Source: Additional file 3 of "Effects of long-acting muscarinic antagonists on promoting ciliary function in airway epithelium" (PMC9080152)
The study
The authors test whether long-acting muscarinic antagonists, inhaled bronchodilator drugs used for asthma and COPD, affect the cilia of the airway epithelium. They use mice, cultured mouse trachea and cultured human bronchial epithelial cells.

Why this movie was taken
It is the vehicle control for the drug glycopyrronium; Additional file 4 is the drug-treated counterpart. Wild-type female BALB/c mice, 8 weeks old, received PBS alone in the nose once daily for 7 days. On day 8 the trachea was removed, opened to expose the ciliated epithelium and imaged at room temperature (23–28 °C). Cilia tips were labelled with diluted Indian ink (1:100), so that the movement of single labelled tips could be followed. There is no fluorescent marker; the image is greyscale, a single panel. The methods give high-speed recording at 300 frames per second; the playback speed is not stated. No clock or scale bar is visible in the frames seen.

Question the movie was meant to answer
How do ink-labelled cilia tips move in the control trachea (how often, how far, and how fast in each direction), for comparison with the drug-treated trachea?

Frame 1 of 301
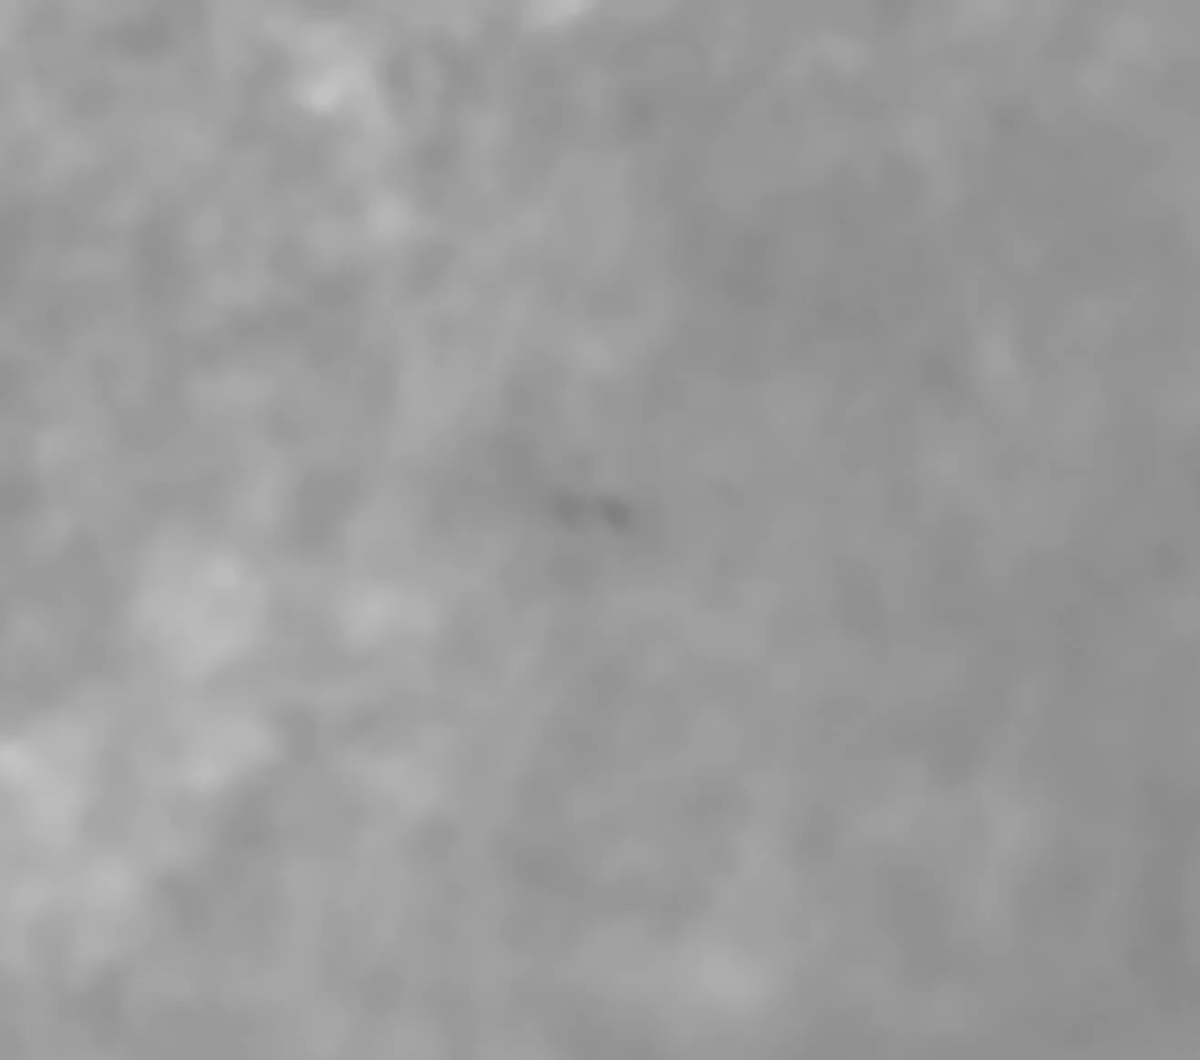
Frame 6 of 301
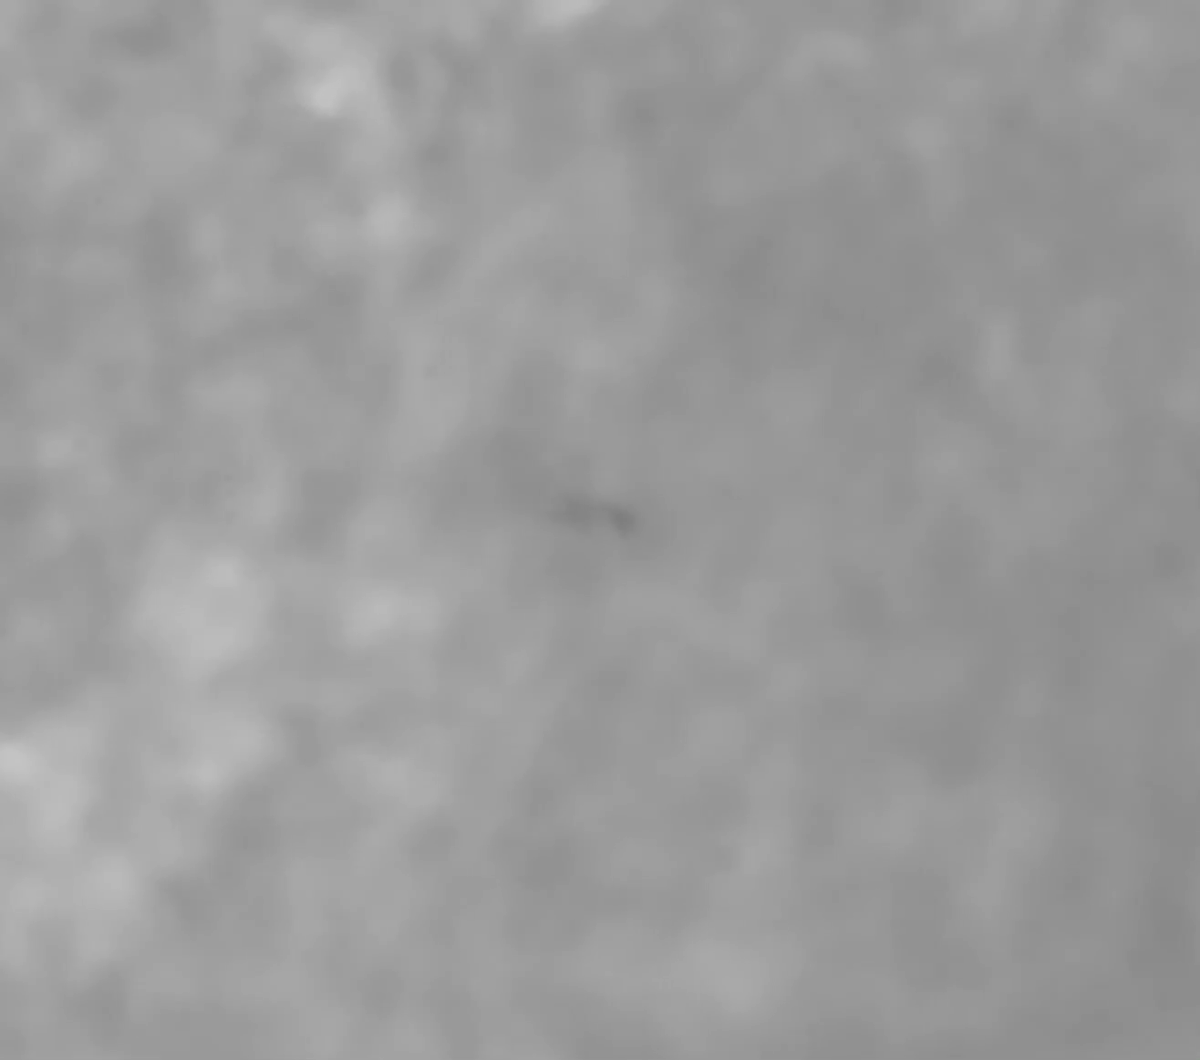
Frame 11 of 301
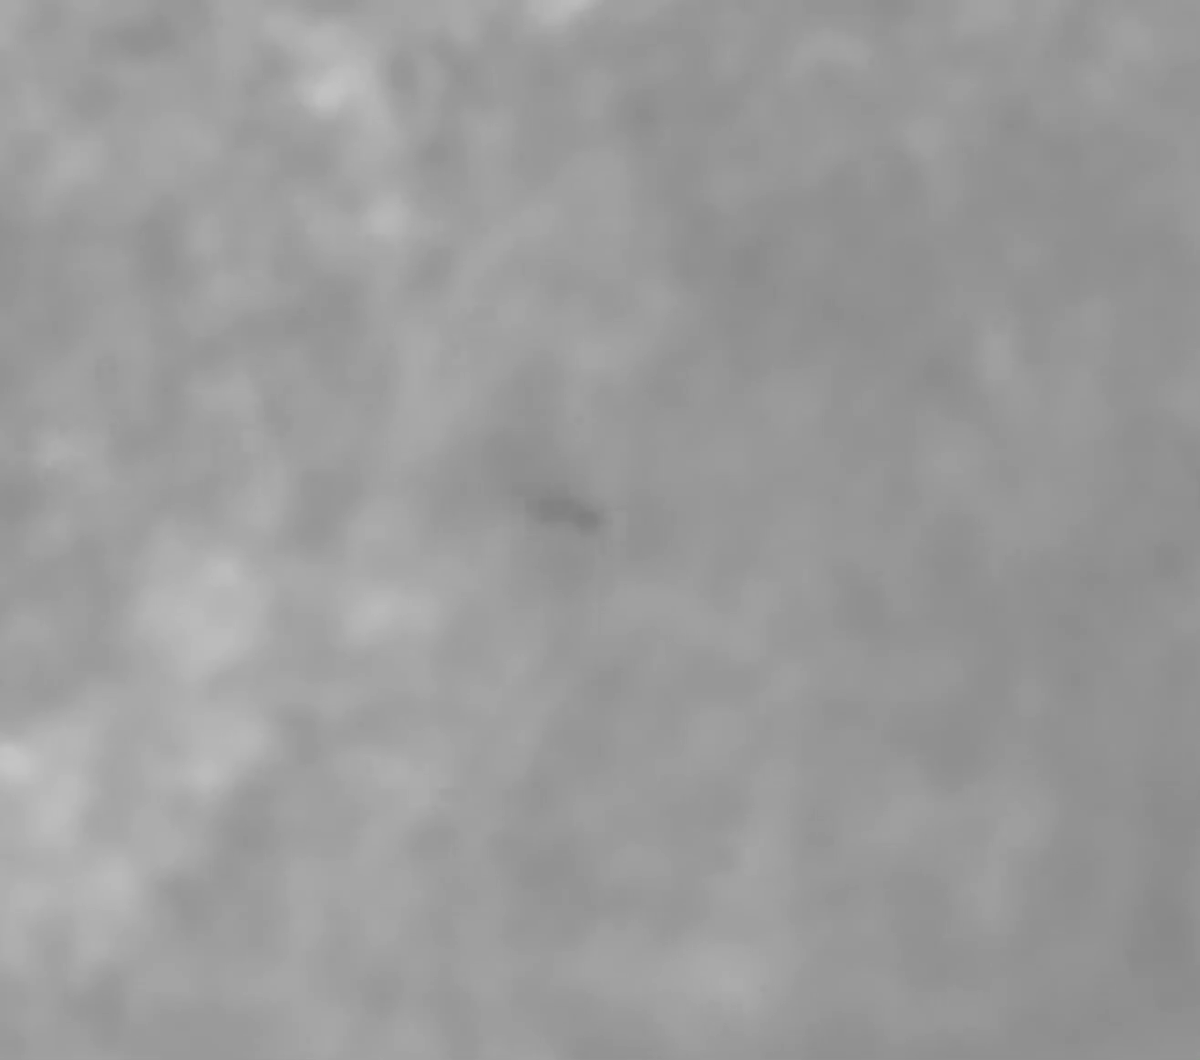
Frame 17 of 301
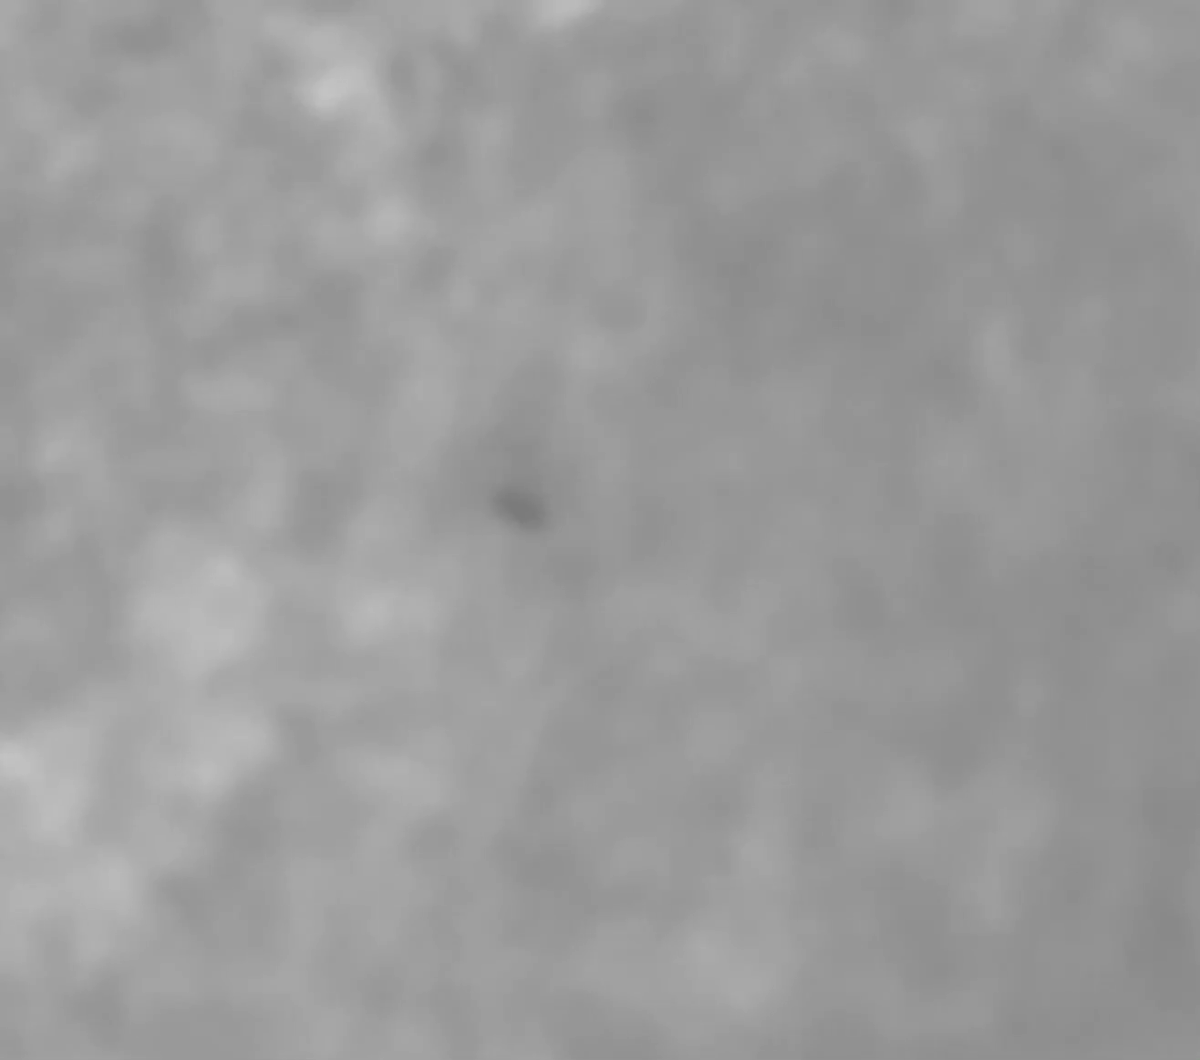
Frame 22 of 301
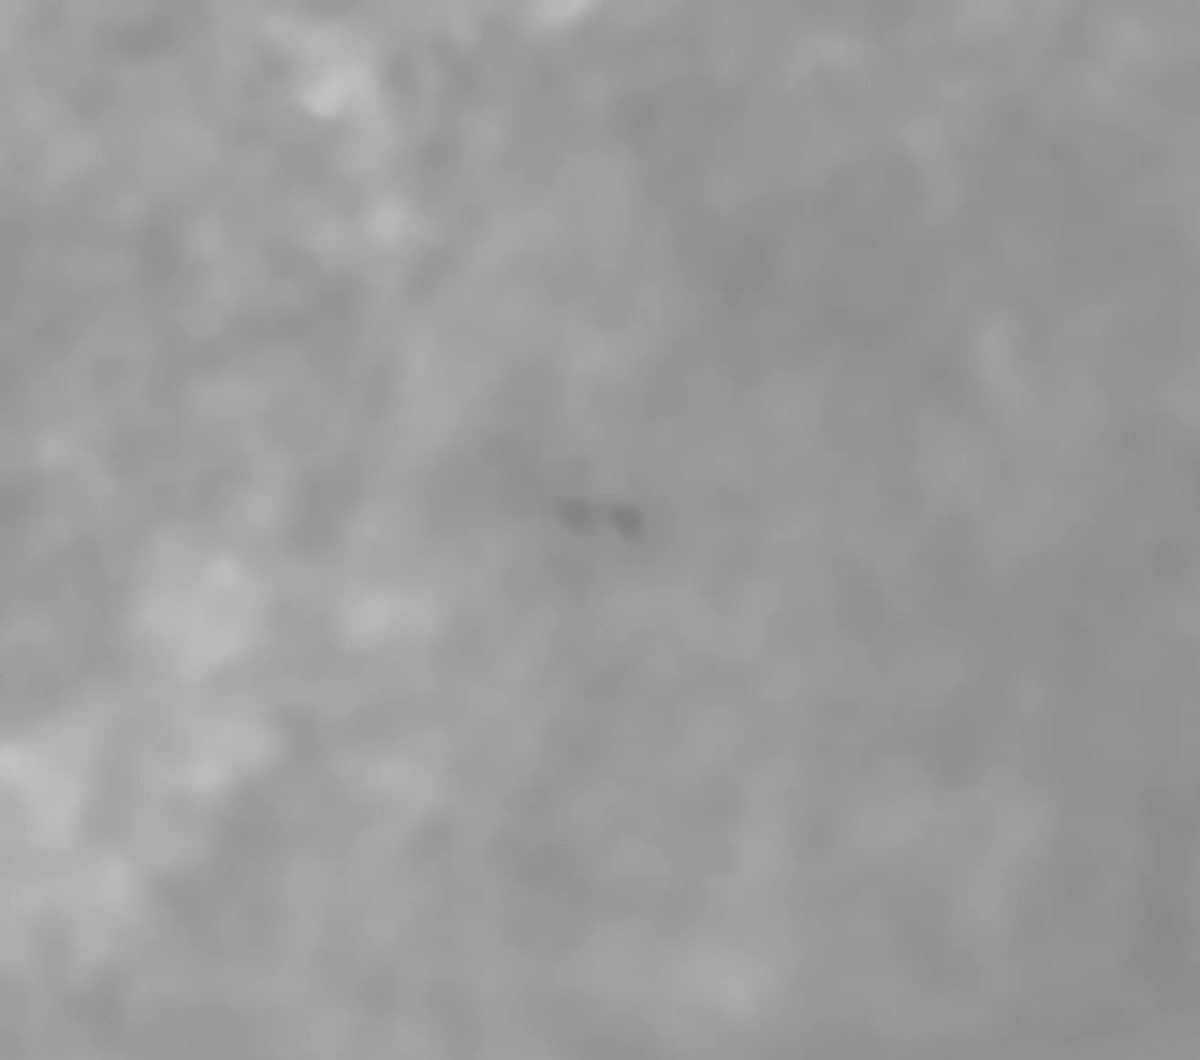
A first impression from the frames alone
Beat-to-beat timing varies in the rest; the rest of the cycle is nearly fixed. Seen in the kymograph: at a line near the outer end of the path, the ink stays for about 9 to 14 frames per beat, while the gap until it returns stays near 10 frames (roughly 9.5 to 11). The gap includes the return, the inner turning and the outward sweep. The period therefore varies mainly in one phase. Inference: the switch that releases the cilium from its rest may be the loosely timed step, while dynein-driven stroke execution is tightly timed. If so, a drug could change frequency by changing the rest alone, which a single frequency value would hide. Limits: one tip, about 13 beats, and one line that also catches part of the creeping return.

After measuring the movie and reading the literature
In one cilium, outer dwell varies beat length
In the one ink-marked tip of a control mouse trachea (13 beats), beats differ in length mostly by how long the tip lingers and creeps near the end of its fast stroke; the one drug-treated tip that could be timed did not show this and was faster in every phase.

What could not be shown comes first. The movie holds one marked tip and 13 complete beats. The only other tip that could be timed, in a glycopyrronium-treated trachea, does not show the pattern (0 of 1). No file gives a second control tip.

A tracheal cilium makes a fast effective stroke, rests, then recovers. The first reader saw in a one-line kymograph that the outer dwell varied while the rest of the cycle hardly did. I tracked the ink by its leading edge and by its darkness centroid in all 301 frames. The quoted ranges hold: outside for 9.2-13.9 frames, away for 9.3-11.8. But that contrast depends on the line chosen, and without the longest beat the confidence intervals include no difference.

Timing each stroke at its own half-amplitude is fairer. The outer part then varied by 8.0% and the inner part by 4.3%, and the outer part carried 0.89-0.93 of the period variance, against 0.57-0.75 if beats were simply stretched. Without the longest beat the share stays near 1, but the contrast in relative spread shrinks to the edge of the null in one tracer and inside it in the other. The time course of the return did not depend on beat length.

The variable part is not a still hold. Time at the extreme (above 95% of the path) did not grow with the outer duration; the slow creep that follows did. The longest beat, frames 250-274, includes a small retreat and re-extension. Nor are the strokes 'nearly fixed': over four phases the relative spreads are similar (0.13-0.17), partly through timing error in short phases.

Between the PBS and GLY tips every phase shortens, not the rest alone, and the paper reports both stroke velocities raised. The suggestion that a drug might act on the rest alone gets no support here.

So the observation is partly confirmed for one tip. Seen: a variable outer dwell with creep, and a return that does not scale with it. Untested: an axonemal switch, against load from ink or neighbouring cilia.

The paper does not report phase durations in the text and figures opened. The nearest opened paper, on isolated mouse tracheal cilia, already shows variable intervals between beats, shortened by pH, with constant recovery-stroke duration; Chlamydomonas flagella are noisiest at stroke transitions. What is left as new is a variance split for one live-tissue tip. Many tips per condition, timed by half-amplitude at a higher frame rate, would decide whether it is general.

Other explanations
1. Threshold artefact. Partly true: explains part of the fixed-line contrast and the anticorrelation. Against as full cause: half-amplitude timing keeps the outer share high in both tracers. 0.15 as sole cause.
2. Uniform slow-down plus independent jitter in each phase. For: equal four-phase CVs, and the centroid CV ratio inside the null without the longest beat. Against: outer share 0.89-1.02 v 0.57-0.75. 0.15.
3. One outlier beat (250-274). For: dominates the variance; fixed-line CV ratios lose significance without it. Against: half-amplitude share stays 0.99-1.02. 0.15 as sole cause.
4. External load from ink or neighbouring cilia, as the cause of the variable dwell. For: two specks, possibly two cilia or a clump; erratic small GLY speck. Not testable: background blocks near the beat frequency are coded too coarsely. 0.3, compatible with the timing result.
5. Frame duplication or dropping. Against: smooth ink track and superposed sweeps. 0.03.

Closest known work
Nearest: PMC11312401 (opened). Isolated mouse tracheal cilia, ATP plus 8Br-cAMP: intervals between beats vary at constant pH (112-584 ms at pH 7.0, 8-72 ms at pH 8.0) and shorten with pH (mean 234 to 31 ms), while recovery-stroke duration is constant across pH (37-40 ms) and effective-stroke duration from pH 7.6. Same: variable interval as a control point. Differs: demembranated cilia, strokes averaged over 10 beats, no variance partition. Left as new: a variance split in one tip in live tissue.
PMC7616081 (opened): Chlamydomonas; waveform noise least in recovery strokes and greatest at power/recovery transitions; fluctuating interbeat intervals. Shape noise, other organism.
PMC3562218 (opened): human airway cilia; defines pause after stroke and after recovery; passages read give no within-cilium variance.
PMC12517402 (opened): states tracheal cilia rest at the end of the effective stroke, citing Ueno 2012 (not opened).
PMC6197291 (opened): tip tracking of isolated tracheal cilia; no rest statistics in passages read.
PMC3555703 (opened): ependymal beat pattern; not this question.

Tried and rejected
- Phase split by fixed levels: sensitive to shifts of the inner turning point; supplemented by per-stroke half-amplitude.
- Low (15%) lines in both tracers merged beats; the centroid at 90% gave an outer share of -0.31, unreliable near the plateau noise.
- Neighbouring cilia as references: coded in 4-frame steps, not usable.
- GLY small speck: too irregular to time.
- Lag-1 period correlation: -0.1 to -0.5 in the PBS tip, n 11-12, not interpreted.

